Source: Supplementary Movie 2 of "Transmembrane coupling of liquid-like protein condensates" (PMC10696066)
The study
The authors make artificial lipid membranes suspended across the hexagonal holes (about 100 µm wide) of an electron microscopy grid in buffer, add purified protein that attaches to the membrane, and film it by spinning disk confocal microscopy. There are no cells. The protein is the RGG domain of LAF-1, known to phase separate in solution above about 10 µM; here 1 µM is used. Its histidine tag binds nickel-bearing lipids in the membrane.

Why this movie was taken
It is part of the basic description of the protein on the membrane, apparently with protein binding only the top surface (inferred from where the text cites it). One panel, showing one grid hole. Green is RGG labelled with Atto 488 (brighter means more protein); the lipid dye also present (Texas Red-DHPE) is not shown. Membrane: 85% DOPC, 15% DGS-Ni-NTA; buffer with 100 mM NaCl, pH 7.4. The printed clock runs from 0 to 50 s over 51 frames, so about 1 s per frame; whether 0 s is the moment of protein addition is not stated. Scale bar 10 µm.

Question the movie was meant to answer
How is the membrane-bound protein distributed over the membrane, and how, if at all, does that distribution change with time?

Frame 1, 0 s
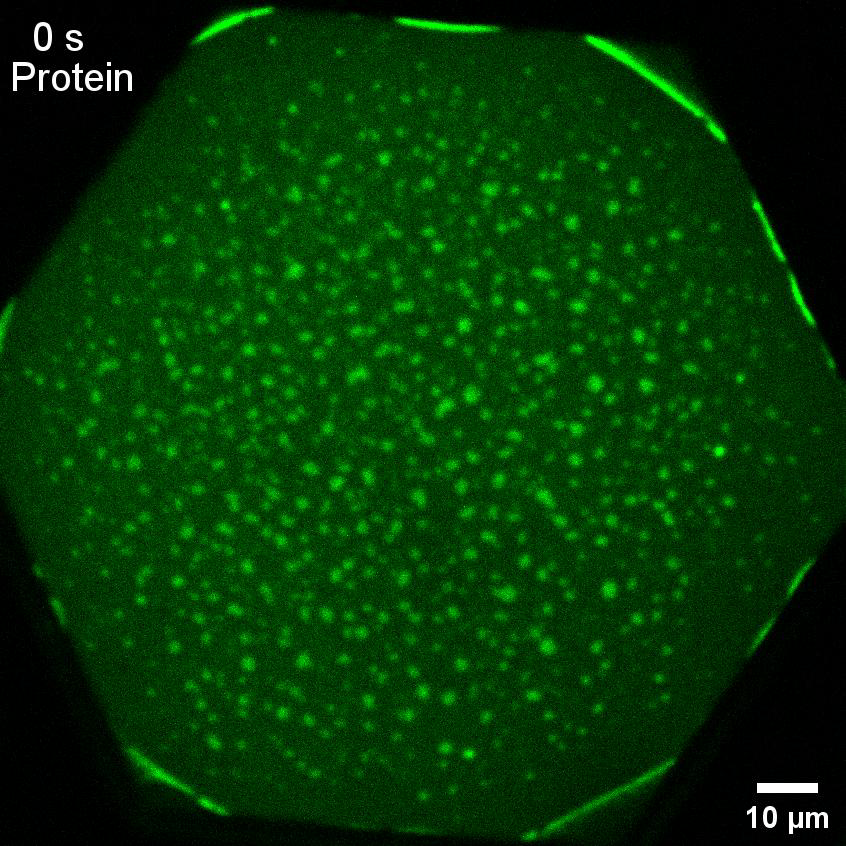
RGG, the disordered arginine- and glycine-rich domain of LAF-1, is held by its histidine tag to nickel-bearing lipids in a fluid bilayer spanning one grid hole. Anchored this way, it can still diffuse in the plane of the membrane. RGG chains attract one another through many weak contacts, and in solution they condense above about 10 µM. Only 1 µM is used here, so any condensation probably depends on the membrane concentrating the protein on its surface. The movie tests whether the bound protein stays evenly spread or separates, and whether any domains behave like a liquid by moving, fusing and coarsening.

At clock zero the protein has already separated: hundreds of RGG-rich domains, roughly 1–3 µm across, sit in a continuous, dimmer layer that probably still holds dilute bound protein. Their small size and large number suggest an early stage of coarsening. Most are roundish, as line tension would favour, but some are elongated or paired; these could be merging domains or just close, unresolved neighbours. Domains thin out toward the rim, possibly because the membrane curves out of focus there. The intense strips along the hole's edge show protein accumulated at the border, perhaps on excess lipid or as condensate wetting the support. One frame cannot establish fluidity.

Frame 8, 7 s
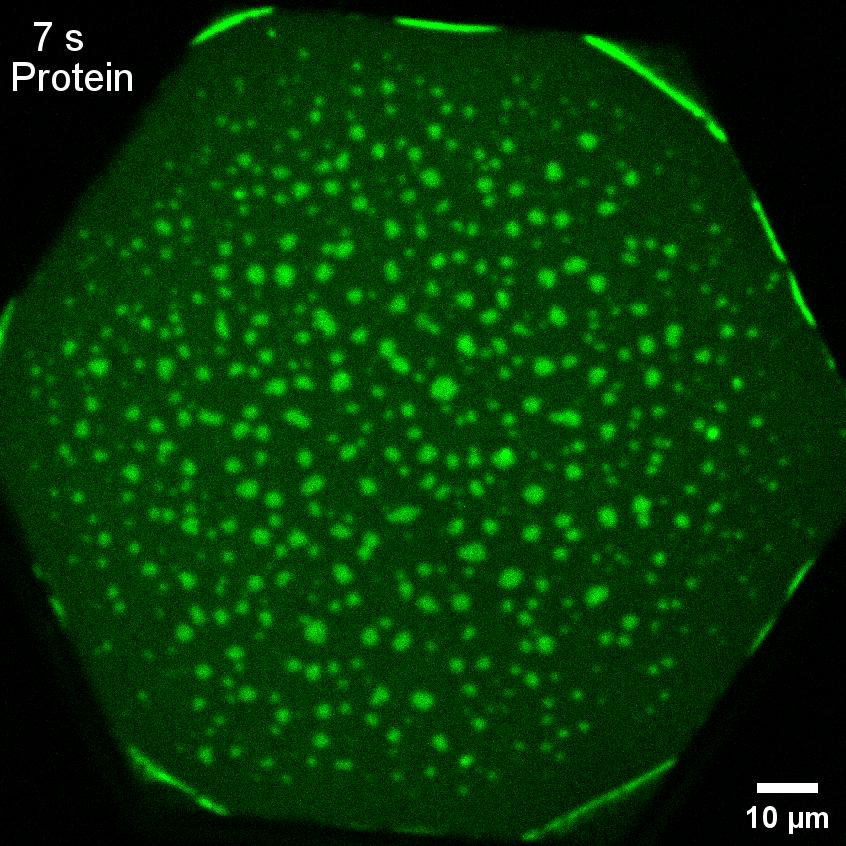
The RGG-rich domains are coarsening quickly and behaving as a two-dimensional liquid: within 7 s they have become fewer, larger and more widely spaced, the biggest now about 4 µm across. Coalescence contributes directly. Near the middle of the membrane, a two-lobed domain at 4 s shortened to an oval at 5 s and was nearly round by 6–7 s. Rounding within a few seconds implies that the chains still rearrange inside the domain while line tension shortens its boundary; a gelled protein patch would keep its lobes. Other elongated domains are therefore probably mergers in progress, supporting that reading of the first frame.

Domains shift positions between frames, so diffusion or membrane flow probably brings them together. Domains of equal size also brighten by roughly a tenth while the layer between them dims slightly and the total signal barely changes, so protein is probably still moving from the dilute into the dense phase. Ripening could add to this but is not resolved here. Near the centre a compact, much brighter particle appears at 3 s, jostles at the edge of a domain and sits within it by 7 s; it is probably a small aggregate or a protein-coated lipid particle. The border accumulations barely change.

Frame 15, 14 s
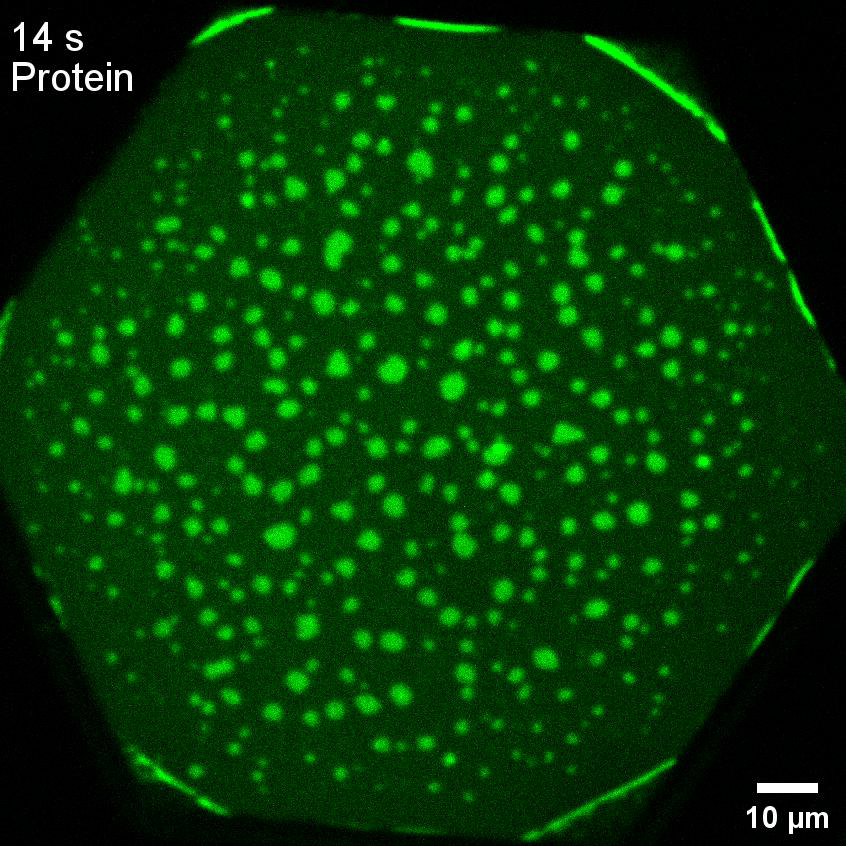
The RGG-rich domains keep coarsening as a two-dimensional liquid, with coalescence again clearly contributing. Near the middle of the membrane, a two-lobed domain at 7 s became one oval at 8 s and was nearly round by 10 s. Beside it, a lobed cluster at 12 s pulled into a compact domain by 13 s. A larger pair to the upper left has joined into a peanut shape about 7 µm long, still unrelaxed at 14 s. Larger mergers should round more slowly, because line tension must move more material against membrane and protein drag.

There are fewer domains, more widely spaced, with the largest rounded ones now about 5 µm across. Large and mid-sized domains are similarly bright at any one moment, as expected for a dense phase coexisting with a dilute one. Both are still changing, though: domains of equal size have gained roughly a tenth or more in brightness since 7 s while the dilute layer has dimmed slightly, so the dense phase is still gaining protein as well as area. Ripening remains unresolved. A few brighter spots persist, including the particle now carried inside a domain near the centre, which has also fused with a neighbour. The border accumulations remain essentially unchanged.

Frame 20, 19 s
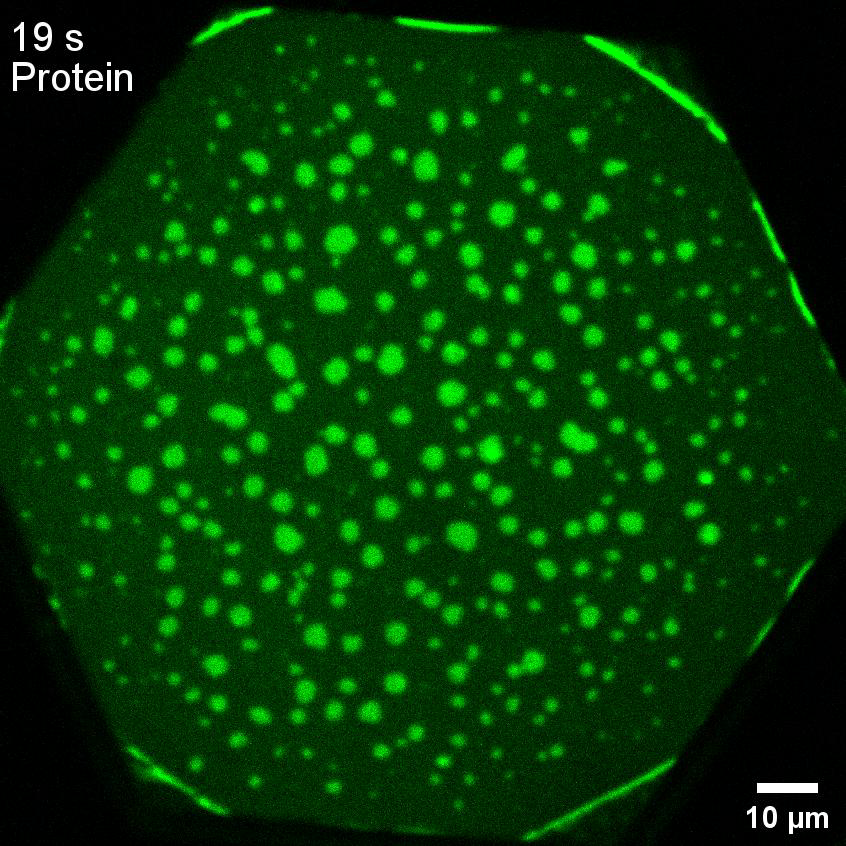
The RGG-rich domains keep coarsening by collision and fusion. The peanut-shaped pair left unrelaxed at 14 s shortened to an oval by 15 s and was nearly round by 16–17 s, ending about 5 µm across. A merger of similar size below the centre, a rod at 15 s, was slower: it was clearly oval at 17 s and still slightly oval at 19 s. Size alone therefore does not set the pace; the two condensates may differ locally in viscosity, thickness or drag, which this channel cannot tell. Right of centre, two stacked domains became one oval at 15 s and a compact domain by 16 s.

New contacts replace those that relax. Left of centre, two neighbours separate at 17 s joined at 18 s and formed a single oval by 19 s; another pair right of centre has just become a lopsided peanut. Neighbours shift in different directions, which suits diffusion within the membrane better than a uniform flow. The dilute layer and domain brightness hold roughly steady, so coarsening now seems mainly to redistribute protein already condensed. The brighter spot inside the central domain persists without rearranging, which supports a small aggregate.

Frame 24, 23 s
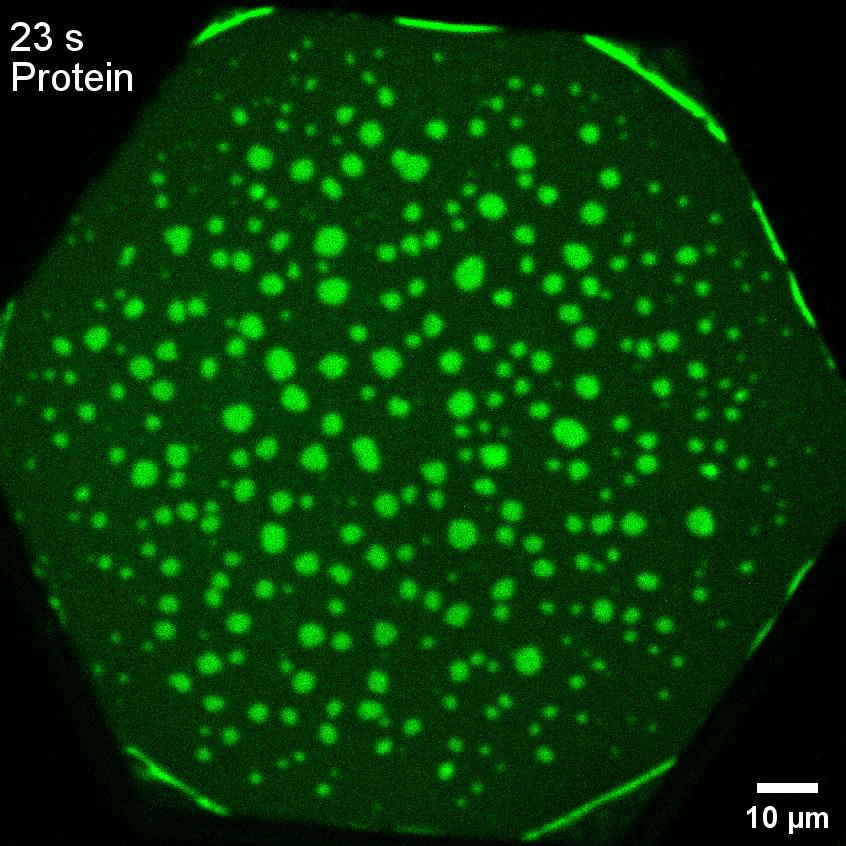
The RGG-rich domains keep coarsening as a two-dimensional liquid, with the whole sequence of coalescence now visible. Just above the membrane's centre, two domains separate at 19 s touched at 20 s, formed a rod about 7 µm long at 21 s and shortened to an oval by 22 s. The oval has not fully rounded at 23 s. The lopsided peanut noted right of centre was an oval by 20 s and compact by 21–22 s. A pair near the right side merged and rounded even faster, between 21 and 22 s.

Proximity does not guarantee immediate fusion: a pair just left of centre stayed close for 2–3 s, then joined at 22 s and is still elongated. The delay could be time spent diffusing into true contact or a brief barrier to joining; blur hides which. The largest domains reach about 5–6 µm, with no clear change in brightness, so condensed protein is still mainly being regrouped. The bright spot persists in its domain.

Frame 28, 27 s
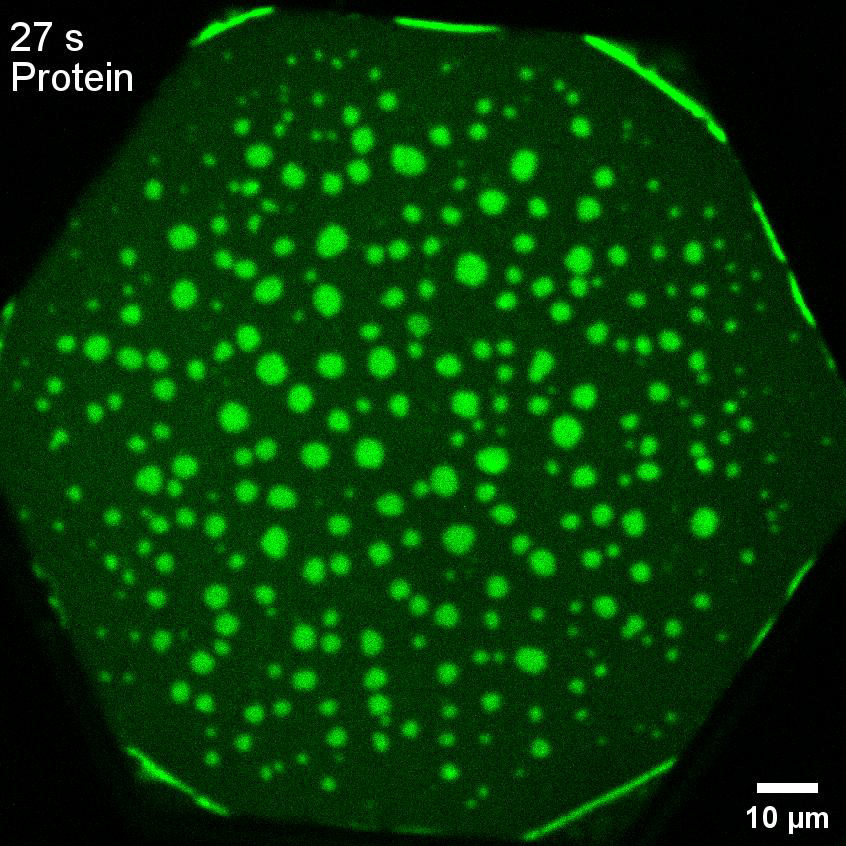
The RGG-rich domains keep fusing and relaxing as liquids, but rounding time varies in a way that size does not explain. Left of centre, the elongated pair that joined at 22 s was still oval at 24–25 s and became nearly round only by 26–27 s. The rod above centre, which holds more material, was already nearly round by 24 s, about 3 s after joining. A smaller pair to the upper left was separate at 23 s, peanut-shaped at 24 s and nearly round by 26 s. The predicted slowing with size is therefore not evident; local differences in condensate viscosity, thickness or membrane drag probably matter as much.

The domain with the bright spot took in a small neighbour at 26–27 s and became oval, so its probable aggregate does not stop the surrounding condensate from fusing.

One domain just above centre dimmed abruptly between 23 and 24 s and stayed dim. Its excess brightness fell by about a sixth at once and a fifth by 25 s, but its area grew by about 15%, so it kept more than nine-tenths of its total signal. The protein seems to have spread out rather than left, perhaps as a bulged patch of membrane flattened or as the patch moved out of the focal plane. Neighbours did not dim, which rules out bleaching of the whole field.

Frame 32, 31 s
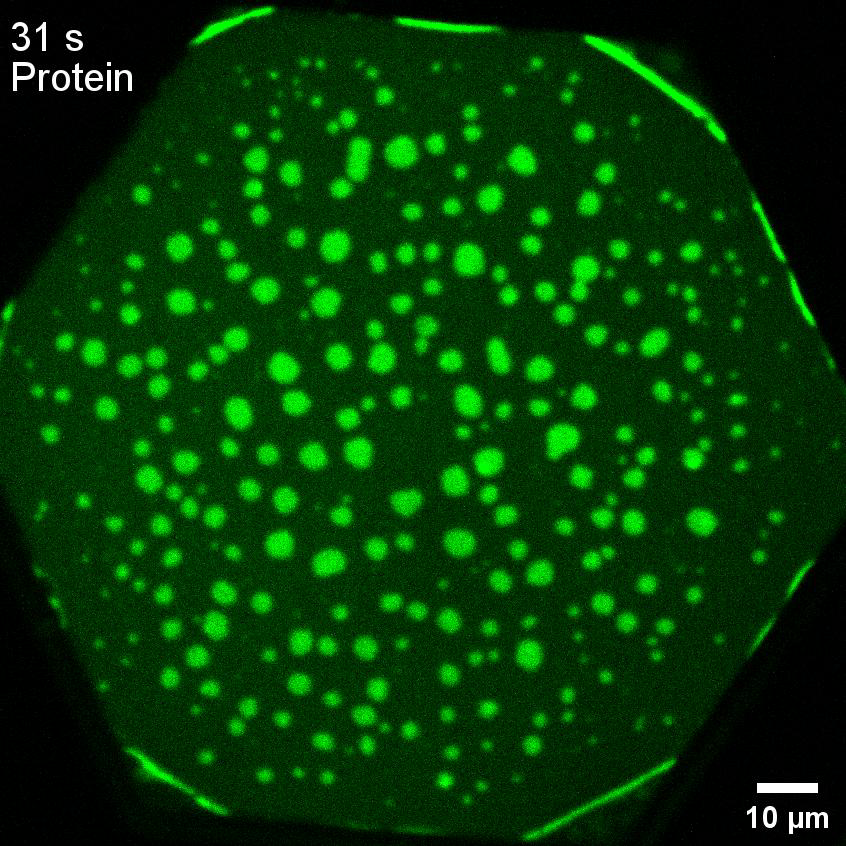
The RGG-rich domains keep fusing, and much of the wait before a merger is the drift into contact. Near the top of the membrane, two mid-sized domains stood about 1.5 µm apart at 27 s and still had a visible gap at 28 s, came into apparent contact at 29–30 s and joined into a rod about 7 µm long at 31 s. Apparent contact therefore lasted only about 2 s. A brief barrier, such as a thin strip of dilute membrane that must drain before chains bridge it, remains possible, but blur could equally hide a last small gap.

Once domains join, relaxation is quick: the small peanut right of centre at 27 s was round by 28 s. Just above it, three small domains fused in sequence, two by 30 s and the third by 31 s. Large domains also absorb small satellites, which briefly leave a tail or lobe, so small domains are lost at least partly by capture.

The dimmed domain stays dimmer than its bright neighbours but has partly recovered, and its total signal is back to what it was before dimming. This supports a patch that spread or left focus for a few seconds rather than one that lost protein.

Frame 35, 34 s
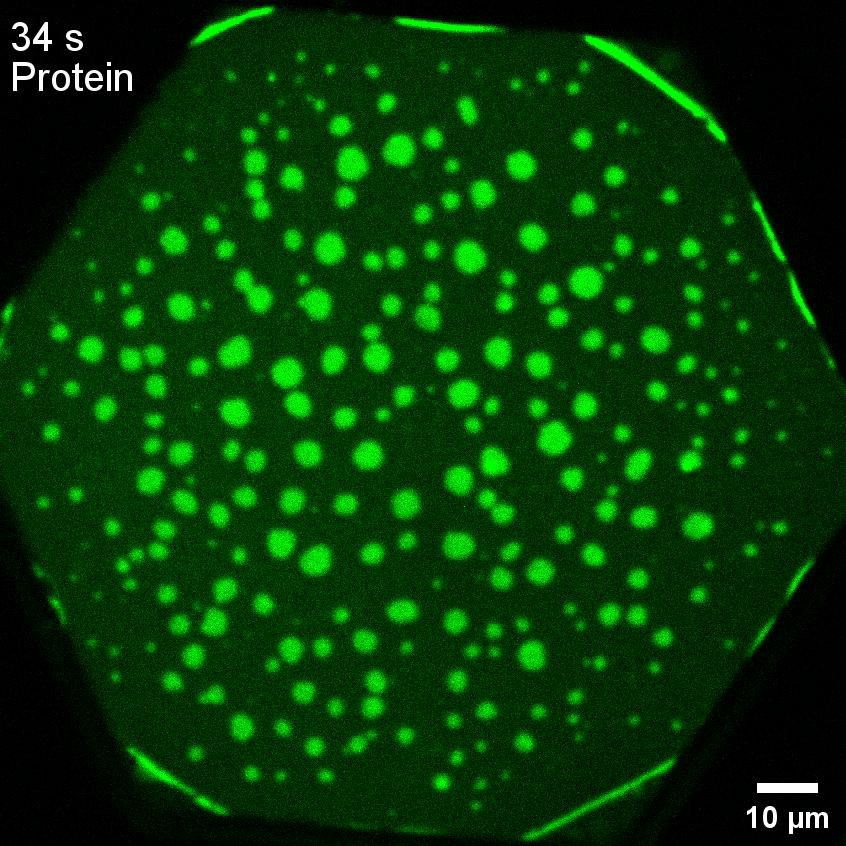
The RGG-rich domains keep coarsening by fusion, and the domain that dimmed earlier has now fused too. It took in a small, brighter satellite by 32 s, forming a kidney shape that was more compact by 34 s. The merged domain was unevenly bright at 32 s, then more even and almost as bright as similar neighbours by 33–34 s. It is therefore a fluid part of the same condensed phase, and the incoming protein probably mixed within a second or two.

The rod near the top of the membrane shortened to an oval by 32 s and was nearly round by 33–34 s, about 5 µm across. A smaller pair to the upper right touched at 32 s, had fused into a lobed shape at 33 s and was round at 34 s. The large merger thus relaxed in about 2 s, faster than some smaller ones seen earlier, so size is not the main control on relaxation at this frame rate.

Three domains at the upper left stay in a close chain without merging, the upper two with a dim gap still visible between some members, while another pair just below them has joined at a narrow neck. The bright spot persists in its domain.

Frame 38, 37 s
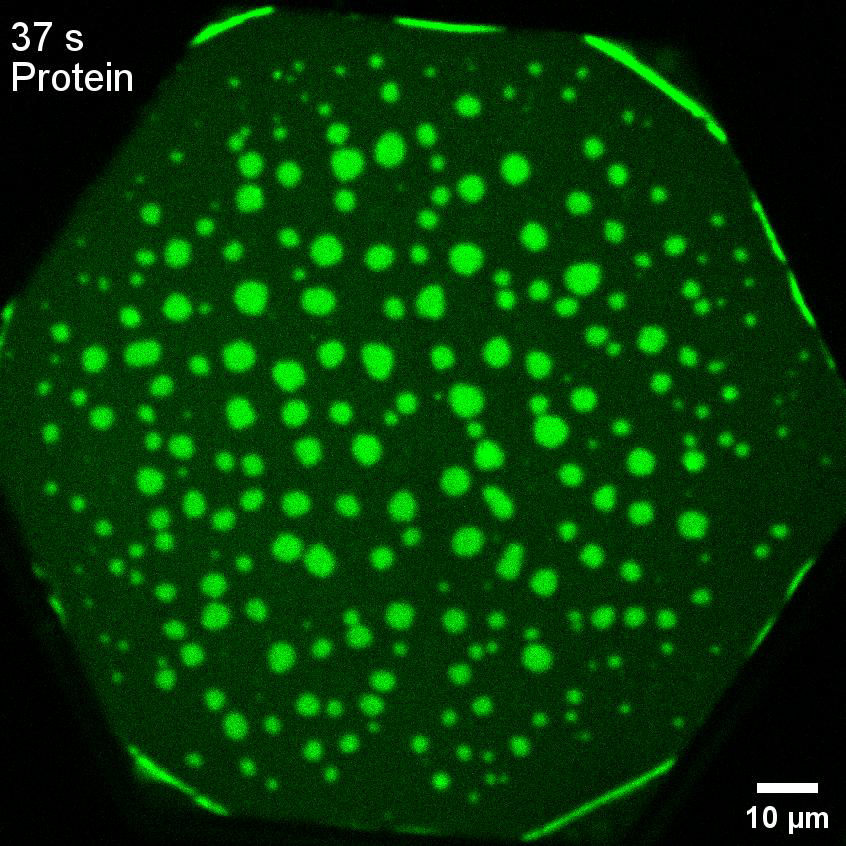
The RGG-rich domains keep coarsening by fusion, and pairs that had lingered near one another are now joining. In the upper-left chain, the lower two domains fused by 35 s and were compact by 36–37 s, while the third stayed separate across a dilute strip roughly 1–2 µm wide. Fusion therefore proceeds pair by pair, as expected if each pair must diffuse across its own gap. The necked pair below them shortened to an oval at 35 s and was nearly round by 36–37 s, about 5–6 µm across.

Large domains also took in small neighbours: one just above centre drew a satellite into a teardrop at 36 s and a blunter pear by 37 s. The formerly dim domain, already close to its neighbours in brightness, fused with the domain above it by 37 s and now matches them, so its earlier dimming left no lasting difference. New elongated mergers at 37 s, below centre and toward the left, show that coarsening continues.

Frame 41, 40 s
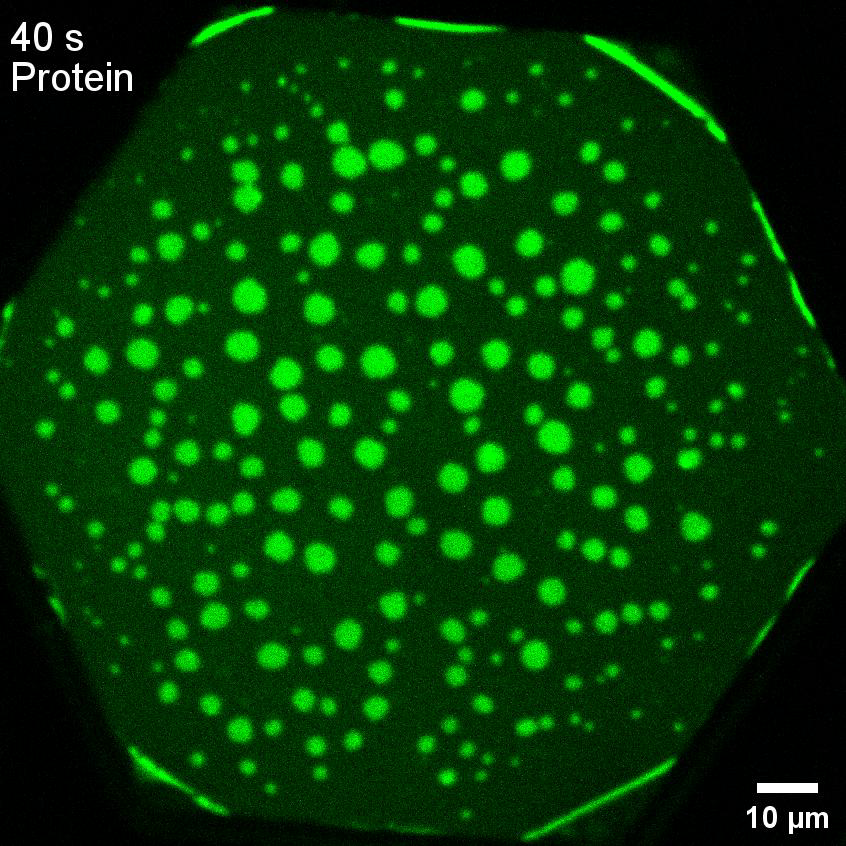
The RGG-rich domains keep relaxing as two-dimensional liquid droplets, and all three mergers left unfinished at 37 s have now rounded. The two elongated domains below centre were ovals at 38 s and nearly round by 39–40 s, about 5 µm across; the one toward the left also became round. One of them went from roughly 6 µm long and narrow to a disc of similar area, as expected if line tension reshapes the condensate without much gain or loss of protein. The teardrop above centre has fully absorbed its satellite.

Encounters do not always end in fusion: two mid-sized domains in the lower part of the membrane nearly touched at 37–38 s but had drifted apart by 40 s. This suits diffusion and a barrier that a brief approach need not overcome, though blur could hide a remaining gap. The upper member of the upper-left chain now abuts its recently fused neighbour, with no broad bridge yet. The bright spot and border accumulations persist.

